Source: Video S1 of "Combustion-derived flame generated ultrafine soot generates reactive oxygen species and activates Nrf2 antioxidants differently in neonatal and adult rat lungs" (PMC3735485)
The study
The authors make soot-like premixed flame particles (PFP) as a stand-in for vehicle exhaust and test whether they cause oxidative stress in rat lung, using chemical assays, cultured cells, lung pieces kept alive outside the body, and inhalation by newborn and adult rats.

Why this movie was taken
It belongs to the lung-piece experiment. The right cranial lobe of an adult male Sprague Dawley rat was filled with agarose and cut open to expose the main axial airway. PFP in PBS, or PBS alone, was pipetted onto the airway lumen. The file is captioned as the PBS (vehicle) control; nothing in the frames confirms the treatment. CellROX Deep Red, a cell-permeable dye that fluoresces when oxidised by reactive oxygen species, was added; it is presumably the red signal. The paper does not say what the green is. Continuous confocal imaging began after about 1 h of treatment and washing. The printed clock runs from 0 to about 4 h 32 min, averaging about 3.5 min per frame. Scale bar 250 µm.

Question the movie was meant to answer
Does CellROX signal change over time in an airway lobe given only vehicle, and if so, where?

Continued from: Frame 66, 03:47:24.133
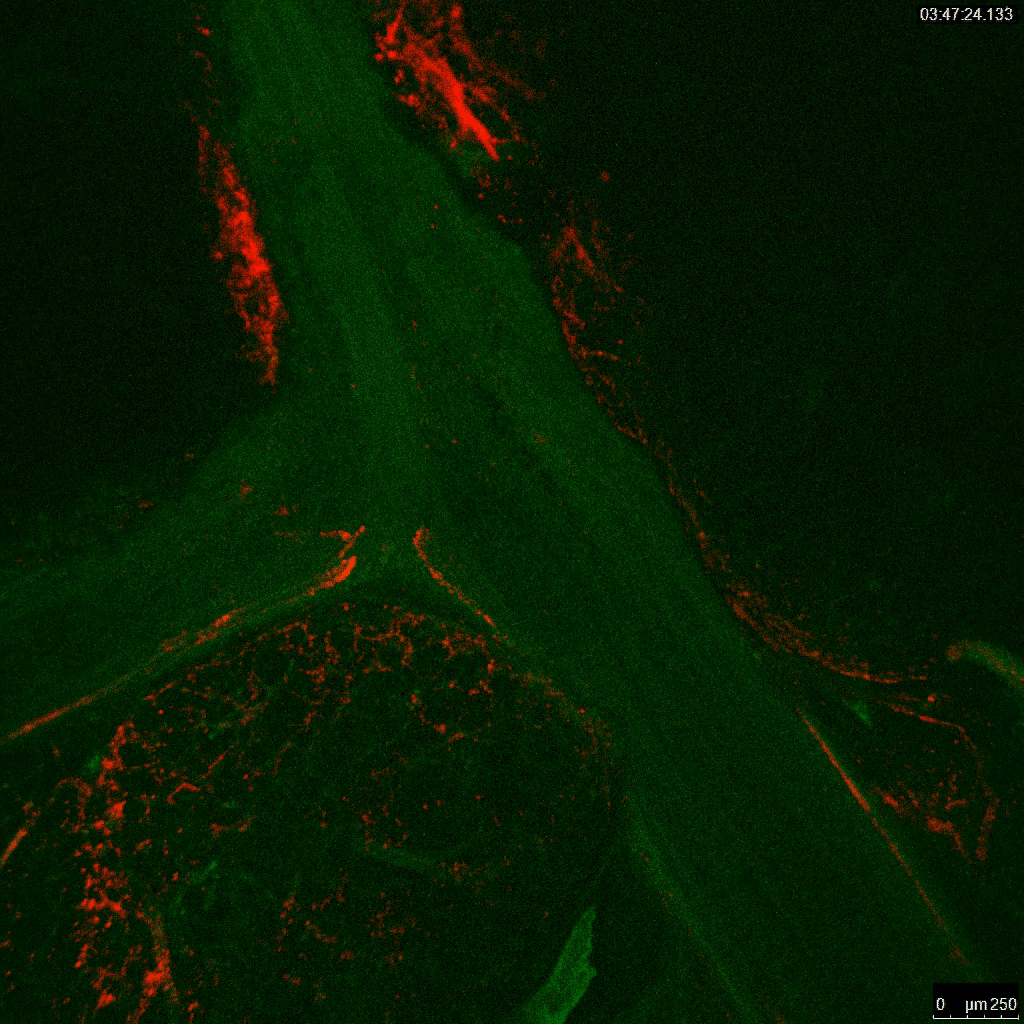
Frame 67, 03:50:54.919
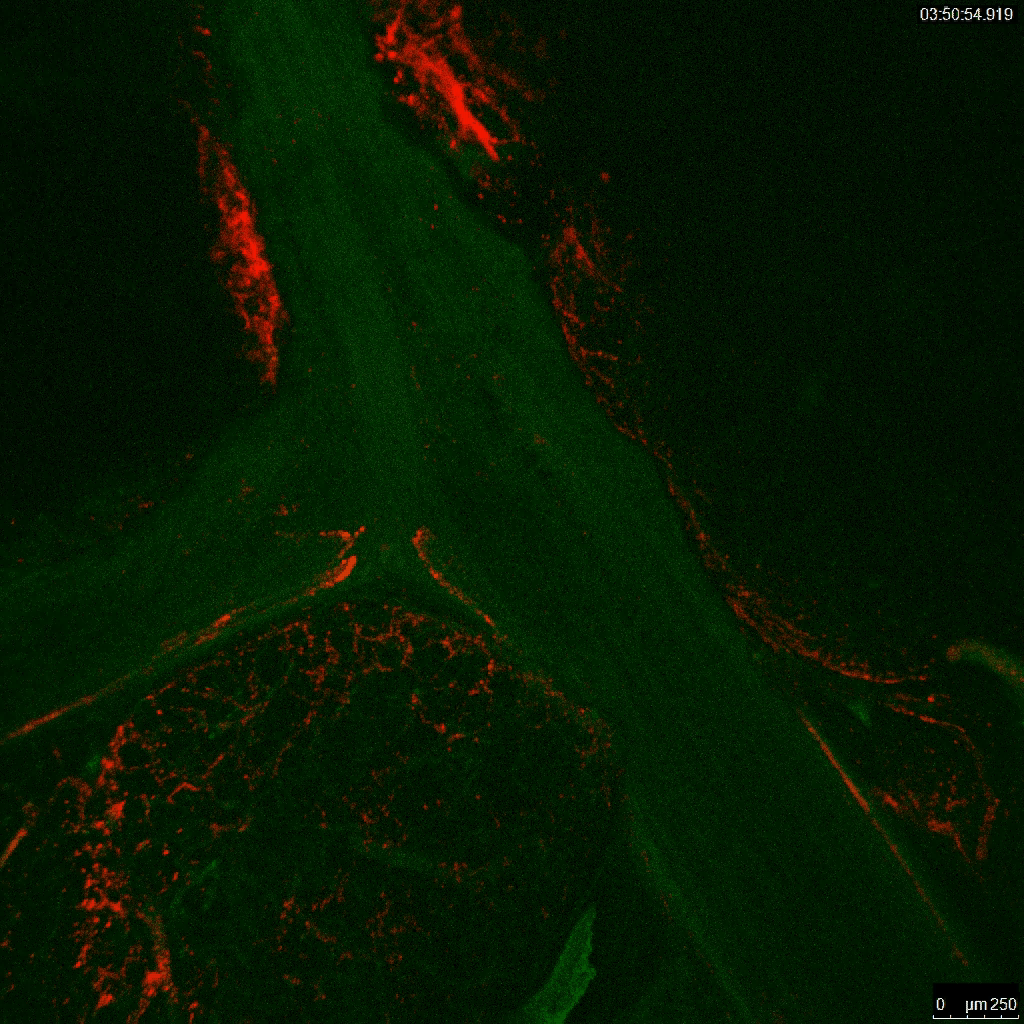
The lobe shows no new CellROX site over these three and a half minutes, but the upper tissue has not stopped gaining. The far-margin strip rises by about 5% and the carina-side strip by 2–3%, which simply continues their earlier pace; the loop-like outline, the carina lines and the parenchymal clusters keep their shape. The speck on the exposed upper wall persists without spreading to its neighbours.

Such gradual change fits cells that keep the oxidised dye while more is oxidised or comes into view, with no sudden oxidative burst or sign of labelled cells moving. The unidentified second signal drops by about 12% in this single step, by nearly the same fraction in wall, parenchyma and empty background, so it reports a change in detection rather than a tissue response. One short interval cannot show whether the older sites are balanced or slowly fading.

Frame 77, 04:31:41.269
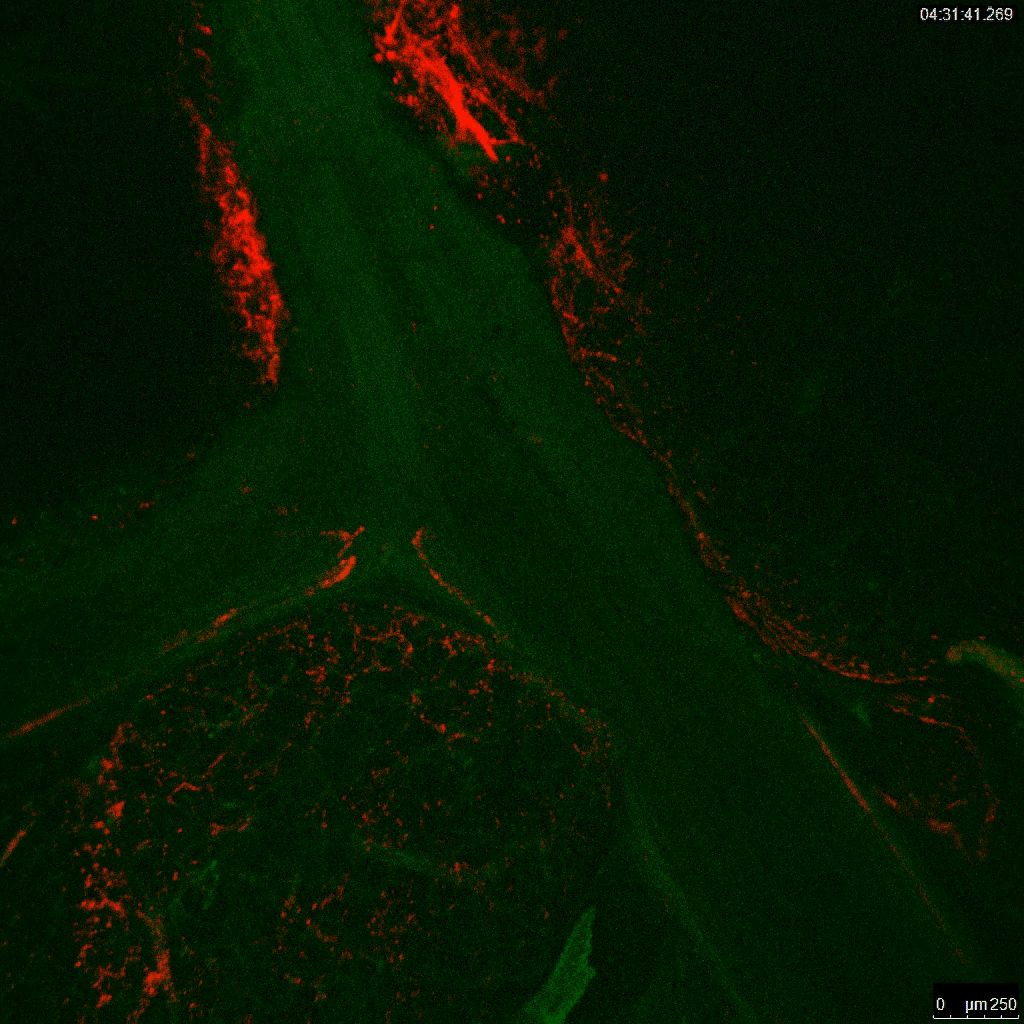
The split across the lobe widens: tissue around the upper main airway keeps gaining CellROX signal while the sites that lit first lose it. Over 41 minutes the far-margin strip gains about 40%, the carina-side strip a quarter and the loop-like outline half as much again, with more fine branches and denser specks between them. Beads of label also become clearer along the side branch's margin away from the carina. The side-branch and lower far-margin lines and the patch outside that margin each lose roughly half, the first parenchymal clusters a third, and the carina lines now fade by about a fifth to a quarter. The outward trail holds level.

Late dye oxidation in some cells, with bleaching, leakage or cell death in others, could produce this split. However, gains lie mostly above the carina and losses mostly below it, and regions that lose most CellROX also tend to lose most of the second signal, as a slow tilt or settling of the lobe through the focal plane would predict. Bleaching of both signals could contribute but would not account for the gains. Labelled structures keep their places relative to the surrounding tissue, arguing against cell migration. The exposed wall keeps only isolated specks, so vehicle-lobe CellROX signal does change with time, but locally and mainly outside the airway wall.

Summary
Airway and alveolar cells constantly make reactive oxygen species, which antioxidants restrain. CellROX records their oxidising activity cumulatively, so its brightness depends on dye entry, oxidation and loss. At 0 min, this opened airway shows signal mainly along thin, probably epithelial lines at the branch margins and carina, and in a patch of parenchyma beside the side branch. These sites and the side-branch wall strengthen together over the first 35 min, then most slow sharply. Blurred signal appears on both sides of the upper main airway from about 30 min and grows into dense strips that are still rising at the end, with no plateau. From about 2 h, tissue along the far margin lights up, forming a loop-like outline by 2 h 48 min and a nearly continuous border later, while small clusters appear deeper beneath the carina. The lower far-margin line peaks near 1 h 30 min and has lost most of its signal by 4 h 32 min; the side-branch line, the patch outside the far margin and the oldest clusters also fade. Structures keep their places relative to surrounding tissue, so cell migration is unlikely, but the lobe itself shifts by tens of micrometres and tissue moves through the optical section.

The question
CellROX signal does change in this lobe, captioned as vehicle, but locally. It rises mainly in tissue just outside the airway, first by the side branch and carina, later along the upper main airway and far margin (compare 0, 1 h 10 min, 2 h 55 min and 4 h 32 min). The side-branch wall gains specks by 35 min that are mostly gone by 2 h 55 min; the main airway wall shows no sustained general rise, and its lower part loses its few specks. The movie answers clearly that signal changes and where in this optical plane, but only partly whether oxidation changes, because dye penetration, bleaching and tissue moving through focus remain possible. The paper's particle-treated movie also begins almost dark and labels patchily over hours, but at higher magnification and with frames about 10 min apart, so the pair cannot give the size of a particle effect.

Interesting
1. The main airway wall stays sparse while attached tissue brightens. Its epithelium could buffer oxidants better or hold less dye, or lie out of focus. I am sure of the pattern in this plane, unsure of the cause. Z-stacks with epithelial and macrophage markers, and glutathione depletion, would test it.

2. Neighbouring regions light up hours apart. This could reflect slow dye delivery through agarose-filled tissue, delayed stress after cutting, or tissue settling into the section; I cannot rank them. Adding an oxidation-insensitive tracer of similar size, or loading dye at different times after slicing, with focus-corrected stacks, would separate them.

3. Gains and losses divide by place. Below the carina the airway wall loses its second signal as its CellROX fades, while the upper wall does not dim until late and fine parenchymal strands sharpen. A tilt or settling of the lobe explains this better than bleaching alone, although bleaching, dye leakage or cell death may add to it. A separate one-step 12% drop of the second signal at 3 h 51 min affects even empty background, so it is a detection change. Focus-corrected stacks, unilluminated control regions and a viability dye would help.

